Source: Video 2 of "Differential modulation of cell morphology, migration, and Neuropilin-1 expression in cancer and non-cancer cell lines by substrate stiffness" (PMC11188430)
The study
The authors culture human tumoral and non-tumoral cell lines on polyacrylamide hydrogels of three stiffnesses (0.15, 3.43 and 80 kPa), coated with poly-L-lysine. They compare cell shape, migration and expression of the receptor neuropilin-1.

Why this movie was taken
It belongs to a set of six time-lapse recordings of HPrEC (normal primary human prostate epithelial cells) and PC-3 (metastatic prostate cancer cells) on the three gels. The file has no caption or label; from the file order it is most probably HPrEC on the intermediate 3.43 kPa gel, chosen to resemble normal prostate tissue, but the cell line and stiffness are not certain. Cells were untransfected and had been on the gel for 48 h. Single panel, phase contrast, no fluorescent marker. Methods give one image every 20 s for 2 h 30 min, which fits the 450 frames. No scale bar or clock is visible.

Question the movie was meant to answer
What kinds of protrusion does the cell edge make on a gel of this stiffness, do they change over time, and do the cells move?

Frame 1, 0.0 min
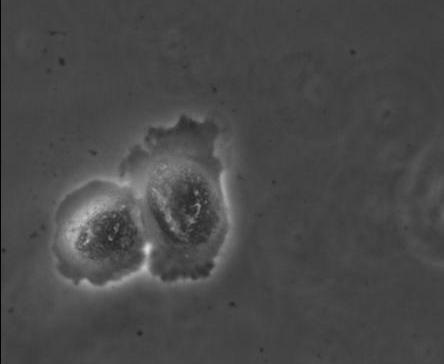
Two touching epithelial cells, probably normal prostate HPrEC on the 3.43 kPa gel, are well spread and extending thin cytoplasm at several places along their free edges. Each has a thick, granule-rich centre holding the nucleus and organelles, surrounded by a flat, organelle-poor lamella, which looks dark and even in phase contrast.

In crawling cells generally, Arp2/3-branched actin pushes the membrane out as a lamellipodium, adhesions anchor it, and myosin II pulls back on them. Gel stiffness sets how much resistance that pull meets, and so how long adhesions and protrusions last. Poly-L-lysine first holds cells by charge; after 48 h they probably also grip adsorbed or secreted matrix through integrins. The recording tests which protrusions form here, whether they persist, and whether they move the cell.

The right-hand cell has broad lamellae with scalloped, toothed margins at two opposite ends, while its outer flank is smooth and bright-edged, probably thicker and not protruding. With two opposed fronts, it has no single leading edge. Its neighbour is rounder, with a smooth lamella on its outer side and small irregular projections along its lower margin. The cells meet along a close border, but this frame cannot show whether junctions have formed, nor which edges are advancing or withdrawing.

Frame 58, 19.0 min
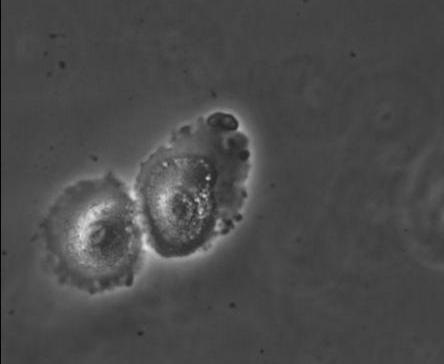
The right-hand cell has resolved its two opposed fronts into one, facing away from its neighbour. By about 3 min it pushes a new lobe out at its upper outer corner, which merges with the existing lamella within minutes. Over the same period the opposite lamella withdraws to a smooth margin. The front then spreads down the outer flank that was smooth at the start. Rac-driven actin assembly there and myosin II contraction opposite probably reinforce this polarity; contact with the neighbour may bias it.

The neighbour goes through a burst of rounded protrusions from about 3 to 13 min, then settles into a scalloped fringe around most of its free edge. These look like blebs, where pressure lifts membrane off the cortex until actomyosin pulls it back. The knobs on the right-hand cell's front could be blebs or ruffles folding up from poorly anchored lamella.

Both cell bodies barely move and stay in contact, so protrusion has not yet become migration.

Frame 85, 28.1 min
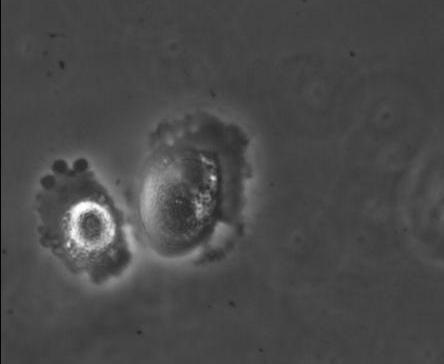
The two cells are pulling apart, mainly because the left cell contracts. From 19 to 23 min its thick centre gathers into a compact, steep-sided mound, whose bright rim is a phase halo, while its outer lamella still spreads. After about 25 min the lamella narrows too, and its inner edge withdraws from the right-hand cell. A mark on the gel just above the left cell is drawn toward it until about 25 min, then slips part of the way back as the nearby lamella withdraws. The cell therefore probably pulls on its substrate and then lets go, as expected if myosin II contraction outpulls weak adhesions. The retained lamella argues against mitotic rounding, though a small focus shift may exaggerate the ring.

The right-hand cell withdraws its fringe on the contact side to a smooth border by 26.7 min, keeping its lamella on the upper and outer sides. This suggests contact inhibition of locomotion, and any junctions were weak or short-lived, although fine tethers could remain unseen.

Rounded knobs on its front come and go within a few minutes, and three appear on the left cell between 26.7 and 28.1 min, quick enough for blebs. Neither cell body has travelled far.

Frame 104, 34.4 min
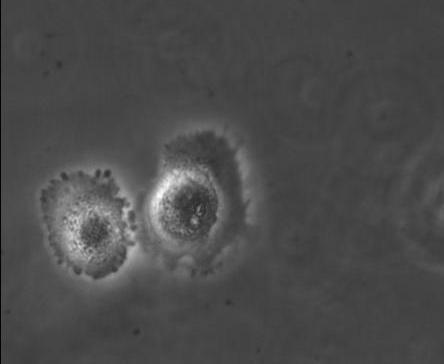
The left cell reverses its contraction and spreads again, so the separation reported earlier was a brief cycle rather than the start of departure. Between 29 and 31 min its mound flattens and the bright rim fades; its outline then rounds out, so defocus alone cannot explain the change. Myosin II tension has probably eased, letting actin-driven spreading win. Its three large knobs give way within a minute to a broad lobe, perhaps blebs settling onto the gel. Much smaller knobs then form around the margin, including the side facing its neighbour.

The right-hand cell now gathers its body into a rounder dome. Its upper front sends out a thin rim until about 31 min, then draws back, while thin lamella extends around its base and the contact side. It has thus partly lost its single front, which weakens the case for lasting contact inhibition. The edges nearly meet again, though a junction cannot be seen, and neither cell has migrated.

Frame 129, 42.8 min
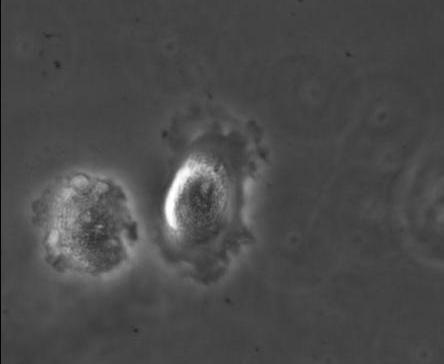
The right-hand cell re-establishes a front away from its neighbour while pulling harder on the gel, and its body now shifts slightly toward that front. Its old upper lamella narrows, leaving by 35.7 min a thin spike on the contact side, probably a retraction fibre, which is gone by 37.1 min. A faint new lobe then grows from the upper outer corner and, by 41-43 min, has spread across the top as thin, irregular lamella. Meanwhile the body narrows, its contact-side flank steepens, and the gap widens. Marks on the bare gel below its base are drawn toward the cell; their displacement doubles between 34 and 43 min, to about a sixth of the body's width, while distant marks share no such movement. The persistent basal lamella is therefore anchored and under tension, presumably from myosin II. Polarity remains incomplete. Contact inhibition regains support, though one more reversal could erase this small advance.

The left cell stays spread but changes protrusion type: its small knobs give way to larger rounded ones by 37.1 min, then pale, rounded swellings around much of the outer margin by 40 min. These could be blebs or folded ruffles. Despite this activity, it goes nowhere.

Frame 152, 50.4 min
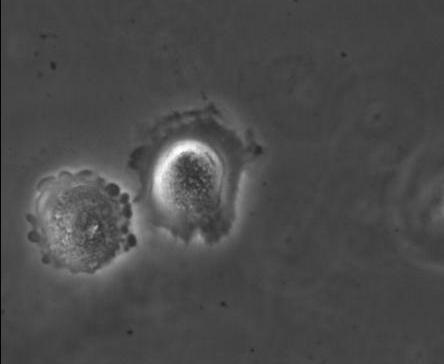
The right-hand cell now lets go of its rear and moves its body a short way up into its front, by about a quarter of the body's length, the clearest displacement so far once the drift of the field is allowed for. The upper lamella becomes denser and better defined but hardly advances, while the toothed basal lamella thins from about 46 min and withdraws to a notched margin by 50.4 min. The gel marks below the base stay pulled toward the cell until about 47 min, then spring back by more than half as this margin retracts. Adhesions at the base thus carried load until they released, and those beneath the front probably hold while myosin II contraction draws the body forward.

The front also sends a lobe from its contact-side corner by about 45 min, and the gap is nearly closed at the end. The earlier support for contact inhibition therefore looks overstated: the cell is not consistently repelled.

The left cell stays in place, producing dark, rounded knobs mainly on the edge facing its neighbour. They cluster by 44.1 min, then change in number and position within about a minute before many reappear by 50.4 min. That turnover favours blebs over stable lamellipodia, with local cortical weakness a possible cause. This protrusion produces no net movement.

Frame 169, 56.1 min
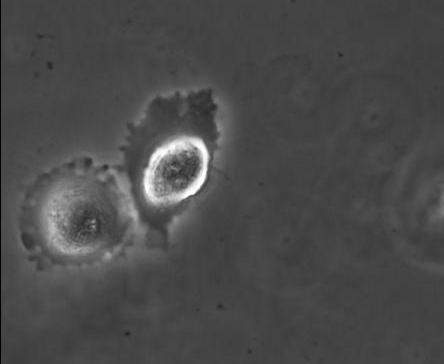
The right-hand cell reorganises its polarity, pulling in its outer flank while extending its upper front. Its base and outer side withdraw from about 52 min, fastest after 54 min, leaving short spikes and then a thin strand, probably retraction fibres still anchored to the gel. The body gathers into a compact oval with steep sides all round, consistent with myosin II contraction. Meanwhile the upper lamella, ragged at first, becomes a denser toothed sheet and advances, and a small thin lobe grows from the base beside the neighbour from about 53.5 min.

After allowing for drift, the body shifts slightly upward and toward its neighbour, so contact is not repelling it; simple contact inhibition is further weakened. The margins now meet or overlap, without evidence of a junction.

The left cell's contact-side knobs keep changing minute by minute until 54 min, then shrink and mostly vanish. Its granular centre draws together as a thin lamella with a finely scalloped edge emerges around it, a switch from probable blebbing to actin-driven spreading, still without migration.

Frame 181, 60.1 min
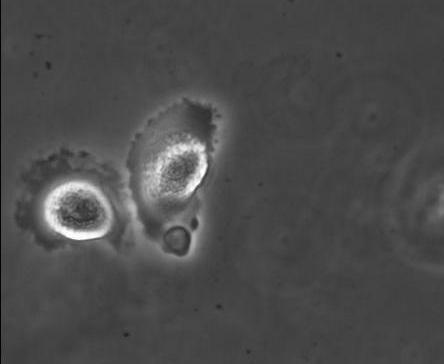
The two cells swap mechanical states: the left contracts while the right relaxes. These opposite changes in one field argue against focus drift. From about 57.5 min, and fastest after 58.8 min, the left cell's granular centre gathers into a steep, bright-rimmed mound. Its lower margin pulls in, while ragged lamella persists and extends on the upper side, so its whole outline begins to move upward, by about a tenth of its diameter. This repeats its contraction at 19-28 min, suggesting recurrent myosin II activity, though two episodes do not establish a rhythm.

The right cell's mound flattens from 58.1 min toward its neighbour, while its outer flank stays steep. Its upper front stops advancing and makes short-lived knobs. The lobe at its base, noted earlier, proves transient: it withdraws by 57.5 min and small knobs follow. A much larger organelle-poor protrusion balloons out between 59.1 and 59.5 min. By 60.1 min a rounder, ring-edged dome lies farther along the base, so the protrusion either travelled or was replaced. Blebs elsewhere expand in 10-30 s and retract in 1-2 min (PMC4632591); this speed and shape strongly suggest pressure-driven blebbing, probably where the cortex weakened or detached. The right cell's body does not migrate.

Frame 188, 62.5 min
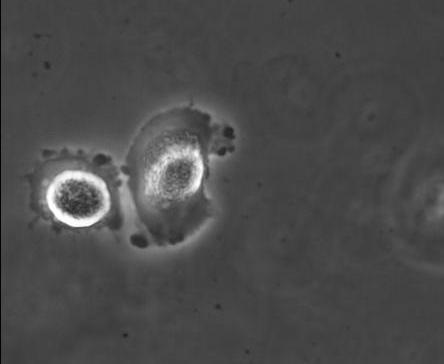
The two cells stay in opposite mechanical states: the right cell spreads at its rear while the left cell contracts and travels. The right cell's large basal protrusion shrinks to a small knob by 60.8 min, then dark lobes swell along the base and lower outer flank from 61.1 min. Within about a minute and a half they flatten into a broad lamella where this cell had been pulled in. Lower myosin II tension probably lets pressure push out lobes that actin and adhesion then stabilise. The upper front withdraws slightly, leaving a spike, while its outer corner sends out a thin, knob-tipped extension, so polarity weakens again.

The left cell's mound rounds up and loses lamella, especially on the outer and lower sides. The whole cell moves upward by about another tenth of its spread diameter in 2.4 min, its lower margin withdrawing as the upper one advances. Knobs along its upper edge at 61.8 min are followed at 62.1 min by thin, scalloped arcs around pale areas inside that margin. Similar brief arcs appear in the right cell. They could be transparent domes rising over the lamella or ruffles folding back, so phase contrast does not settle which protrusions are blebs. The right cell's body does not migrate.

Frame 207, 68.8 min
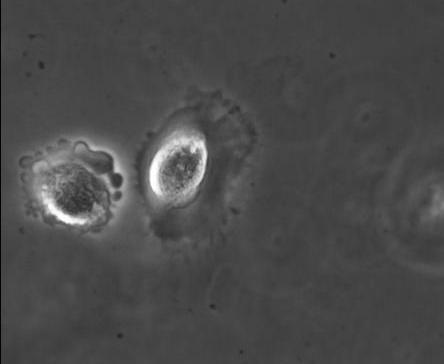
The cells swap mechanical states again, and the right cell makes its clearest front facing away from its neighbour. A large, smooth dark lobe bulges from its lower outer flank at 63.5 min and becomes a ragged fringe within a minute. By about 67 min this fringe has joined the upper outer extension in a thin, toothed lamella along the whole flank, suggesting that a bleb or swelling can seed actin-driven spreading. Between 67.8 and 68.8 min the body gathers into a steep oval and the contact side withdraws, widening the gap, probably through myosin II contraction. After drift correction, the body shifts slightly up and outward.

The left cell relaxes from about 63.5 min: its mound opens on the upper side, where granules spread, while the lower side stays steep. Smooth, organelle-free domes balloon there and change shape within a minute. This favours the bleb reading for many of its protrusions, though folded ruffles may contribute. Its outline climbs by nearly another tenth of its diameter, toward the side where the domes form, and halts at about 66 min, so blebbing may help it move. Repeated alternation hints at coupling through the gel, but could be coincidence.

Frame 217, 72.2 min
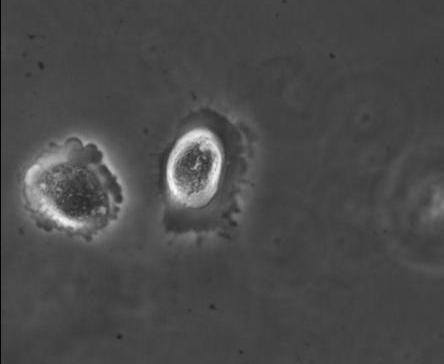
The right-hand cell completes a step away from its neighbour by pulling in its rear while its outer front holds. Its body moves outward by about a third of its own width, with no matching field drift, in what is so far the clearest sideways locomotion. The contact-side margin withdraws steadily, more than doubling the gap. It uncovers a small mark on the gel that was already visible when this area was bare at 36-40 min. As the margin passes, the mark shifts back away from the cell and then stays still, probably elastic recoil of gel that the rear had been pulling. Myosin II contraction probably breaks these rear adhesions, while those under the outer lamella bear the load. The front does not advance: its toothed edge stays put, the upper lamella retracts, and dark knobs or ruffles gather at the lower outer corner. The body ends compact and steep on all sides, so this step may stall.

The left cell stays in place despite vigorous blebbing. Organelle-free domes on its upper side and knobs facing the gap change within a minute, and one dome overlaps the cell body at 70.5 min, so these protrusions are not simply flat, anchored lamella.

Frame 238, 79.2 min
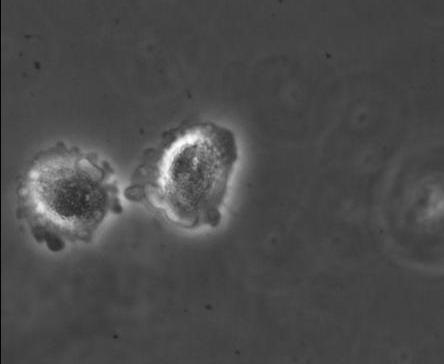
The right-hand cell loses the front it had just stepped toward and switches to blebbing, mostly toward its neighbour, so the outward step stalls. Between 72.2 and 74.5 min its outer lamella withdraws, leaving a concave edge between two corners. The upper corner briefly carries a ring-shaped knob, and by 76.8 min short spikes, probably retraction fibres, line the flank. Adhesions there probably gave way under myosin II pull.

As the mound opens and granules spread, small contact-side knobs give way to smooth domes by 76.8 min. By 78.2 min large organelle-free protrusions reach across the gap; a minute later they have changed shape and position. This favours pressure-driven blebs, though ruffles may contribute. They nearly touch the neighbour, but the body hardly moves after drift correction.

The left cell keeps changing its knobs and domes without travelling. It does not contract as the right cell relaxes, which weakens the earlier suggestion of mechanical coupling.

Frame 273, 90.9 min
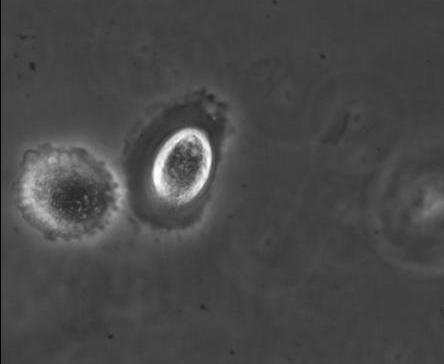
The right-hand cell switches from blebbing to spreading, then gathers its centre while keeping a broad lamella around it. Its large protrusions toward the neighbour are gone by 81.2 min, replaced by a flat, pointed sheet, and by 83-85 min lamella surrounds most of the body. This fits blebs giving way to actin-driven spreading, though direct conversion is not resolved.

From about 87 min the granular body draws into a steep oval; the neighbour gains no such rim, so focus drift is not the main cause. The ragged basal fringe pulls back to a smoother margin, but most of the lamella holds. Peripheral adhesions probably resist central myosin II contraction better than during the earlier step. The near-encircling sheet gives no clear front, and the body shifts only slightly, up and toward its neighbour. Their margins nearly meet without obvious repulsion.

The left cell loses its large lower knobs by 81.2 min; contact-side knobs recur until about 89 min, then give way to fine scallops. It stays put.

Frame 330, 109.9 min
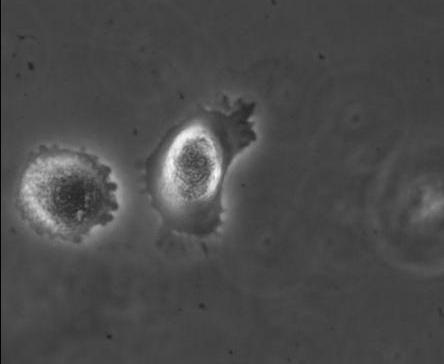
The right-hand cell breaks the symmetry of its encircling lamella and takes another step away from its neighbour. By 94 min its basal lamella has pulled in, so the peripheral grip I inferred earlier was short-lived. The granular body broadens through about 97 min, though slight defocus may exaggerate this. By 100 min new ragged lamellae have emerged at the base and upper outer corner, and by 103.6 min the upper one has a looped, folded margin, more like a ruffle than a bleb.

Between 103.6 and 106.9 min the contact-side margin withdraws and opens a clear gap. The base then narrows to short spikes, probably retraction fibres, while the upper lobe becomes denser and toothed. The concave flank between these ends suggests tension strung between adhesive corners. Myosin II probably frees the rear while the upper front holds; after drift correction, the body has moved outward by about a fifth of its width.

The left cell's contact-side knobs change repeatedly, at times reaching its neighbour, but it stays put.

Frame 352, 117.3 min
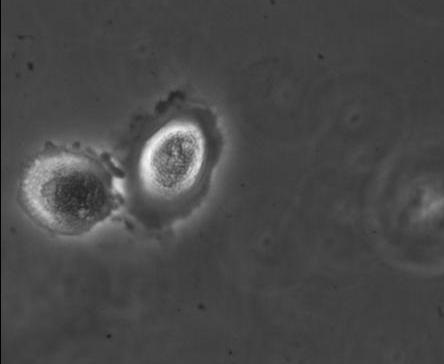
The right-hand cell reverses its polarity and steps back toward its neighbour, undoing the outward step just described. New protrusion comes first: by 112 min faint, ragged lamella emerges along the contact side and lower corner, and by 113.6 min it has become a broad sheet. The upper outer lobe then shrinks to a spike and is gone by 115 min, and the concave flank straightens, as expected if adhesions at that corner release and tension relaxes. The granular body follows, fastest after 113.6 min, moving by about a third of its width without field drift. Rac-driven actin assembly probably builds the new front while myosin II pulls in the old one; a rim of lamella persists at the former front.

The left cell's knobs elongate on the side facing the approach, with a curved fold at 114.9 min suggesting ruffling as well as blebbing. Their margins meet without obvious repulsion, so neighbour-driven escape does not explain the steps; the right-hand cell appears to oscillate instead of migrating persistently.

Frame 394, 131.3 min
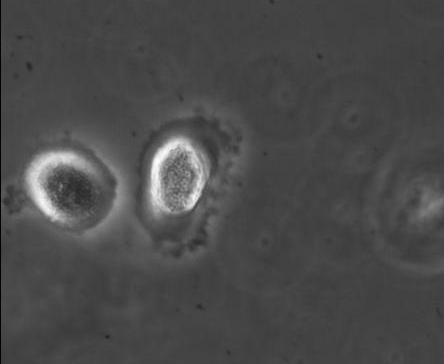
The right-hand cell completes its inward step, then reverses again, and this time both cells withdraw where they meet and protrude on their far sides. Until about 124 min its outer flank pulls in flush against the granular body, which moves roughly a third of its width toward the neighbour, leaving lamella at the top and base. New faint, ragged lamella appears at the upper outer corner from about 125 min and spreads along the outer flank by 131.3 min, while the body returns outward by a similar distance without matching field drift. Front assembly thus again accompanies or precedes rear withdrawal, probably by Rac-driven actin first and myosin II pulling after.

The left cell keeps its contact-side knobs until 129 min. Then they vanish, its margin smooths and narrows, and a knobby cluster emerges on its outer side; its body barely moves.

Such mutual withdrawal resembles contact inhibition of locomotion, so my previous dismissal of neighbour influence was too firm, although the earlier tolerated contacts show that any such response is inconsistent.

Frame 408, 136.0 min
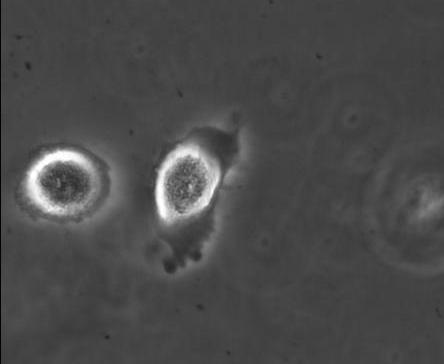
Both cells now contract together and pull further apart, roughly doubling the gap, but neither builds a single front. The right-hand cell loses the ragged lamella along its outer flank by about 133 min and its contact-side lamella by about 134 min. Lamella survives only at the upper outer corner and base, leaving the cell elongated, with a thin strand, probably a retraction fibre, on the concave outer flank. Adhesions at these two ends probably hold while myosin II clears the sides between them. Its body shifts outward by up to a fifth of its width. The base narrows to a point, then carries rounded knobs that rearrange within a minute, probably blebs.

The left cell loses its outer cluster by about 135 min and gathers into a nearly symmetrical mound with a thin, scalloped fringe, moving little. The far-side protrusions in both cells were thus mostly short-lived: mutual withdrawal continues, but organised escape does not follow. This shared contraction also further weakens the earlier idea of alternating states.

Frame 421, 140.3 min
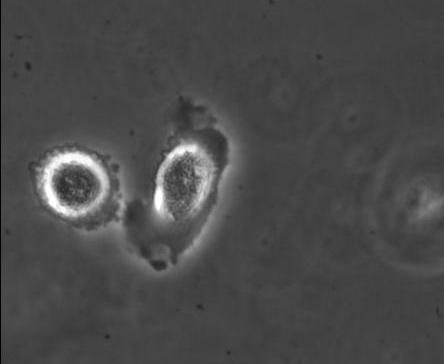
The cells reverse their separation and protrude toward each other, and the left cell shifts a little toward its neighbour. Its compact mound moves steadily inward by about a tenth of its width against stationary gel marks, while its outer fringe withdraws and contact-side lamella extends. Front actin assembly with myosin II pulling in the rear probably explains this.

The right-hand cell extends its base toward the neighbour from 136.6 min, first as a knob, then a ragged sheet crossed by a fold at about 138 min, suggesting ruffling. Its upper outer spike retracts as a new ragged lobe grows at the top, and the concave flank fills out. The rim dims on the outer side, consistent with partial relaxation, but the body hardly moves.

The left cell's knobs reach out by 139 min and the margins nearly meet by 139.6 min. Its knobs then shorten, perhaps on contact or through ordinary turnover. The mutual withdrawal was therefore brief, so any contact inhibition is not lasting.

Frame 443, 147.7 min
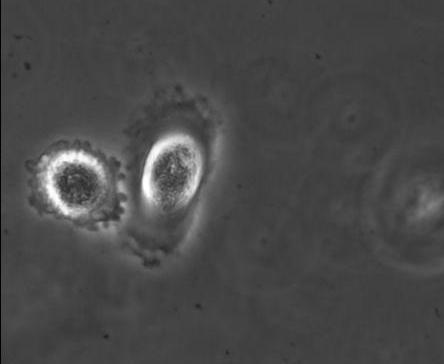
The right-hand cell builds lamella on the side facing its neighbour and moves its body that way, reversing the earlier outward shift. The ragged lobe at its top folds briefly at 141.6 min, probably a ruffle. It then widens toward the neighbour and by 145-146 min runs down the previously bare contact flank as a pale, toothed sheet. Meanwhile the outer lamella narrows. The granular body moves inward by about a seventh of its width through the interval, after drift correction, and rises by a similar amount, mostly before 144 min. It moves while the lamella is still growing, so actin-driven spreading and myosin II pulling probably act together here, without a clear lead. The base first loses its knob and smooths, then regrows a ragged fringe, so the front is not exclusive.

The left cell halts its inward shift and protrudes all round. Its larger knobs include a dark contact-side lobe at 146.3 min that is gone by 147.7 min, which favours blebbing. The margins meet or nearly meet without obvious retreat, supporting the view that the right-hand cell oscillates locally, with no lasting contact inhibition.

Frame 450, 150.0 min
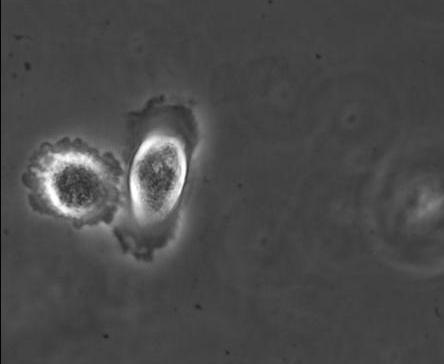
The right-hand cell finishes its step toward its neighbour mainly by pulling in its rear. Its outer flank withdraws almost flush against the granular body by about 149 min, and the top lamella narrows and draws down. The body moves inward by about a quarter of its width with no matching field drift. It fills the contact-side lamella, whose edge barely advances at mid-flank, so myosin II probably pulls the body into a front already laid down by actin assembly. Only the lower contact-side corner gains a dark, toothed lobe.

The left cell stays put while its knobs rearrange; a bright, rounded dome on its upper outer side at 148.3 min is gone by 149 min, favouring a bleb. The cells end in close apposition without clear retreat, though no junction can be seen.

Over the recording, these edges alternate between lamellae, probable ruffles and blebs. The right-hand cell's sideways steps repeatedly reverse, so its vigorous protrusion yields mostly local oscillation. Both cells nevertheless finish higher on the gel than they began, the left by about half its diameter, but neither moves persistently.

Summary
Two cells, probably HPrEC on the 3.43 kPa gel, repeatedly remodel their edges. Actin assembly probably spreads thin lamellae, while myosin II contraction gathers the granular bodies, withdraws weakly anchored edges and drives blebs. The left cell contracts at 19-28 min, respreads by 34 min, and contracts again from 57.5 min, this time travelling upward until about 66 min. The right cell forms a front away from its neighbour by 19 min, pulls on the gel below it until about 47 min, then releases its base and moves up. It steps outward at 68.8-72.2 min, loses that front and blebs, and spreads around most of its margin by 85 min. It then swings outward by 110 min, inward by 124 min, outward by 136 min and inward again at 150 min. Contact is sometimes followed by withdrawal, often not.

Measured against distant gel marks, the left cell's outline ends about half a cell diameter higher than it began, with most of the climb between 57 and 66 min. The right cell's body also ends higher, by nearly half its width, besides oscillating sideways.

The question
The movie answers partly. The edges make broad toothed lamellae (0.0 min), rounded knobs (50.4 min) and smooth organelle-free domes (72.2 min), with folded margins that are probably ruffles in intervening frames. These types change over time: lamellae last minutes to tens of minutes, whereas knobs and domes often change within a minute, as blebs do in other cells (PMC4632591). The cells do move, but modestly: the left shifts upward between 50.4 and 68.8 min, while the right moves outward by 72.2 min and is back near its neighbour at 117.3 and 150.0 min. Phase contrast cannot securely separate blebs from ruffles, and one uncaptioned pair cannot show a stiffness effect.

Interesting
First, the gel reports force. Marks below the right cell are drawn toward it, by about a sixth of its body width at 42.8 min, and spring back between 47 and 53 min as its basal lamella retracts. The lamella was thus anchored and loaded until it released. I am confident of the recoil; that myosin II supplied the force is inferred. Embedded beads with paxillin imaging and blebbistatin would test it.

Second, the left cell translocates without a lasting single front, its lower edge withdrawing as its upper edge advances, with domes on the leading side by 65 min. This could reflect bleb-assisted movement, mechanical coupling or a gel gradient. I am confident of the displacement, not its cause. A smooth lobe on the right cell at 63.5 min also becomes a ragged fringe that joins a lamella by 67 min, so bulges may seed spreading; confidence is low. Membrane and F-actin markers, with Arp2/3 inhibition, would help.

Third, the right cell's polarity repeatedly reverses. Its outermost positions come near 75, 109 and 137 min and its innermost near 97, 124 and 150 min, roughly half-hourly, though so few cycles do not prove a rhythm. New lamella sometimes precedes body movement, as at 112-117 min. Competing fronts with short-lived adhesions might explain this. Rac and RhoA biosensors in isolated cells and pairs, comparing the three stiffnesses and integrin ligands with poly-L-lysine, could test it.

